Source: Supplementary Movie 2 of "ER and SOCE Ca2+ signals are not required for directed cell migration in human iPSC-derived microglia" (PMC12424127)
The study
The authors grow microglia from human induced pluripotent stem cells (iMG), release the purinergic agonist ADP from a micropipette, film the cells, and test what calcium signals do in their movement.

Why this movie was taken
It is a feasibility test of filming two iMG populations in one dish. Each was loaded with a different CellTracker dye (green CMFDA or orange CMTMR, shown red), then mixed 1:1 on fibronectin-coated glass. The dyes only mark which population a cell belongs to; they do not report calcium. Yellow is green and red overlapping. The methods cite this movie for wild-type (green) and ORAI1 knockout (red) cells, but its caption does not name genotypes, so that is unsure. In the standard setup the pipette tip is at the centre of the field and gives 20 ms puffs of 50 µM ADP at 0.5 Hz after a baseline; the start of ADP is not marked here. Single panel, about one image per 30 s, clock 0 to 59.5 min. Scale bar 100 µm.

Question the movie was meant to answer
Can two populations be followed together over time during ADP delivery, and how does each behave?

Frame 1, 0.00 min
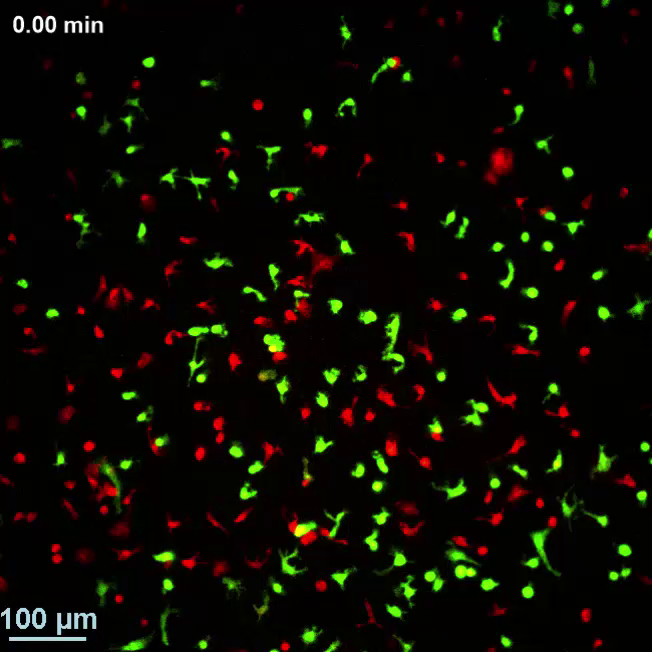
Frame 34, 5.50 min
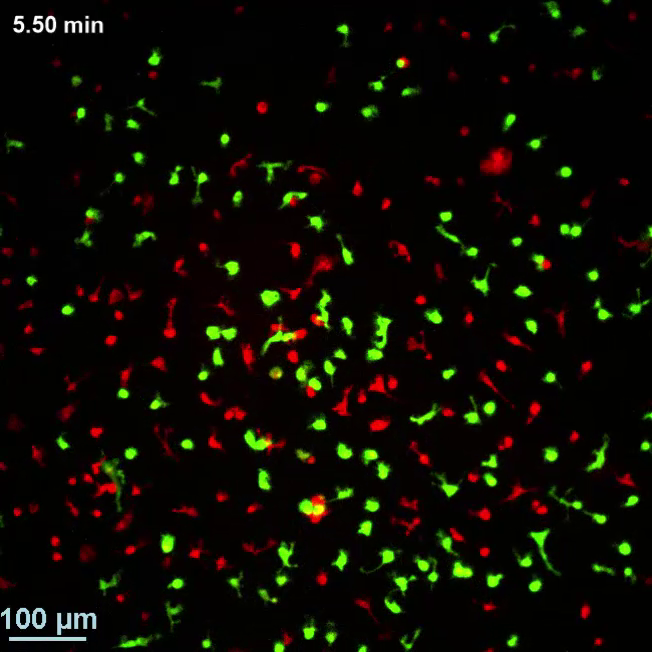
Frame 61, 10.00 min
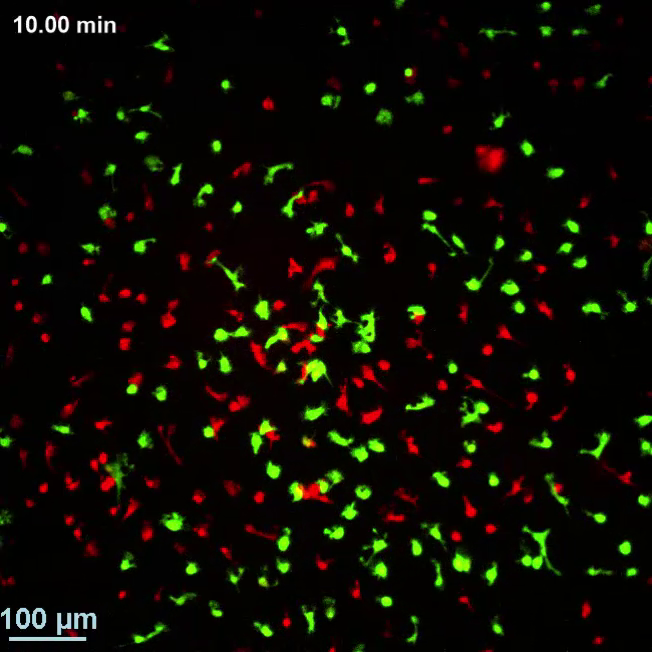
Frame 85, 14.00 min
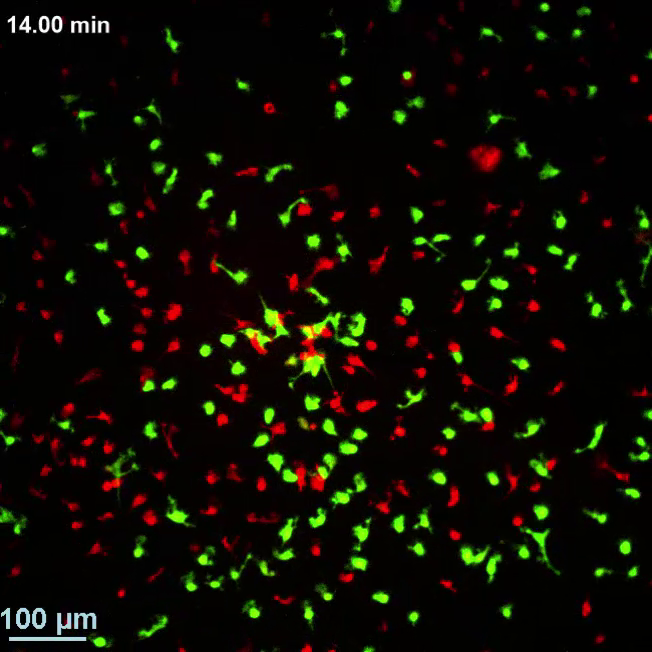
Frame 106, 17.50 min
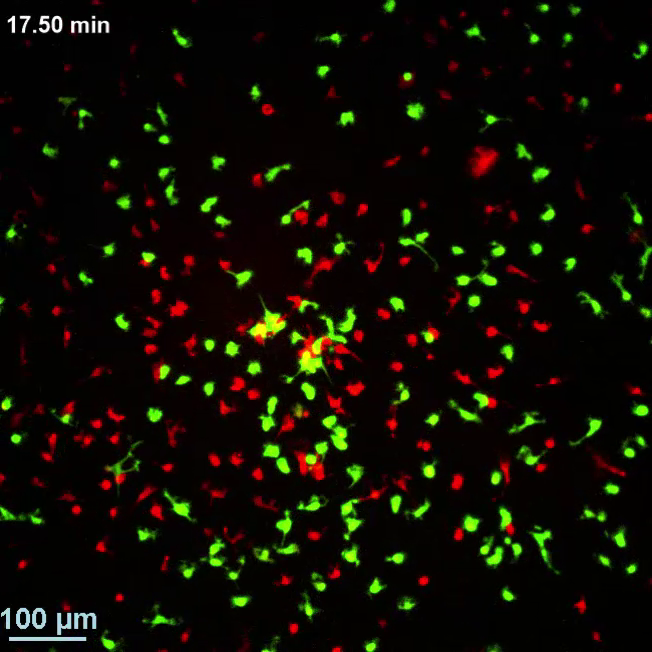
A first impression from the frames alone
Microglia speed up over half an hour instead of adapting to the cue. From the notes' tracking: mean path speed rises from about 3 to above 6 µm/min and inward speed about doubles by 26–31 min, in both dye populations. Established: Gi-coupled receptor responses often desensitise under steady agonist, so a slow rise needs an explanation. In the companion calcium movie, a different dish, the calcium rise has largely fallen by about 15 min, so movement may outlast it. Inference: ADP build-up, slow cytoskeletal priming, an attractant released by gathered cells, or simple warming of the dish could each do this.

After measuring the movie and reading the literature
Microglia near an ADP source slowly accelerate
In one dish, human microglia crawling toward a pipette of ADP moved faster over about half an hour, most clearly within about 300 µm of the pipette and without steering better, and this movie cannot say why.

The cause is untested: no temperature record, tracer or no-ADP dish accompanies this movie, and the one other movie does not repeat the effect.

The speed-up itself is seen. With repeated images removed and the skipped time point corrected, path speed rises from about 3.1 to above 6 µm/min by 29-32 min in both dye groups of this dish. Changing the linking distance does not alter it, a radial correlation that follows no single cell agrees, and immobile objects exclude stage drift.

It has two parts. During the first 4 min cells beyond 300 µm start moving while near cells already run inward, so ADP was acting at or before clock 0; this is nearly half of the average rise. Near cells then dip to about 3.4 µm/min at 4-9 min and the zone climbs to about 5.8 by 28-32 min, with directional index little changed. The same 144 cells go from 3.65 to 5.20 µm/min after recruitment is over. The gain is two-fold at 90-150 µm (30 early, 47 late tracks) but 1.2-fold, not distinguishable from none, at 390-480 µm. The two-fold figure compares different cells, so arrival of fast cells may contribute.

The grading disfavours uniform warming as the only cause and favours something centred on the source, though far cells are also less responsive. The paper's tracer creeps up with the right timing, but only 20-25% and similarly at all distances. Two results complicate a clock-driven story. Near radial speed falls back by 52-57 min, yet cells followed from 30-35 to 45-50 min still speed up (4.43 to 5.17, n=116), so part of the gain may go with each cell's own journey or with which cells stay trackable.

In the companion movie overall speed is flat over about 12 min of ADP, and near cells slow down. Some early adaptation therefore seems present in both movies, so 'instead of adapting' is too strong. There the calcium fall near 15 min coincides with loss of directed movement, index 0.57 to 0.05, as if ADP delivery stopped; movement does not outlast calcium.

The paper analyses 10 min from 1 min after ADP and plots motility against distance; the Supp Fig. 1 plots could not be viewed. Earlier work shows faster microglia 30 min after uniform ADP. What is left is a modest, unreplicated time course with ordinary causes open.

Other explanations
1. Dish warming (about 20% as main cause). For: 37 °C heated stage after room-temperature handling of chelator-loaded cells (not stated for CellTracker dishes); flat index; HL-60 cells gain about 0.7 µm/min per °C on fibronectin at unchanged persistence length. Against: x2.0 [1.64-2.43] near versus x1.19 [0.95-1.49] far; non-chemotaxing cells 2.9 (n=44) to 3.6 (n=32), within error. Not decisive: a 20% rise everywhere is compatible, and far cells respond less anyway.
2. Selection (about 15% for the near-zone grading; unlikely for the whole rise). Near-zone early and late values come from different cells (30 versus 47 segments): fast cells arrive from outside and others join the pile. Same-cell gain (n=144) speaks against selection as the whole cause, but those cells are survivors that started at about 324 µm, so a same-cell doubling near the source is NOT shown.
3. Cell-intrinsic priming or adhesion change (about 15%). For: same-cell gain, also in a later cohort (n=116). Against: weak far out, where ADP had acted since about 4 min; lower dose could explain that.
4. Attractant from gathered cells (about 10%). For: centred. Against: the pile grows to 60 min while near radial speed falls after about 44 min; in SuppMovie1 cells at 180-280 µm lost direction despite a pile. Speaking for it, weak inward drift returned there later (0.3 to 1.2 µm/min at 20-28 min).
5. Tracking error, drift or skipped frame (<3%): gate tests, radial correlation, immobile objects.

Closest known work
PMC8906810 (opened, passages) is nearest: uniform ADP raises speed and displacement of iPSC-microglia, measured at baseline and 30 min after ADP (414-602 cells), via P2Y12/P2Y13 and needing external calcium. Same: ADP raises speed, still raised at 30 min. Left as new here: in a gradient, speed climbs over half an hour after recruitment, more near the source, at flat index. One dish.
PMC12424127 (source, opened) and PMC10827168 (preprint, opened, passages): same assay, early 10-min averages only.
PMC9054779 (opened, passages): temperature raises HL-60 cell speed; supports the warming rival.
PMC4422560, PMC3355119, PMC7066204, PMC7804120: seen in search only, not opened.
Six searches of titles and abstracts; absence is weak evidence.

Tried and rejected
One single process: rejected, the first 4 min are recruitment. Tracking error: rejected. Stage drift: rejected from immobile objects. Selection: rejected as sole cause by the same-cell test (n=144), NOT rejected for the near-zone doubling. Uniform warming: disfavoured as sole cause, not excluded. 'Movement outlasts calcium': rejected in SuppMovie1. Innermost SuppMovie1 bin (60-130 µm), which kept a high index after 14 min, was not trusted because the cell pile sits there. Raw frame difference not used as evidence: it depends on cell area and brightness. Same-cell subgroups split by early inward speed suffer regression to the mean (slow group 2.20 to 3.59, n=43, inflated; fast group 4.74 to 6.29, n=85, if anything deflated).

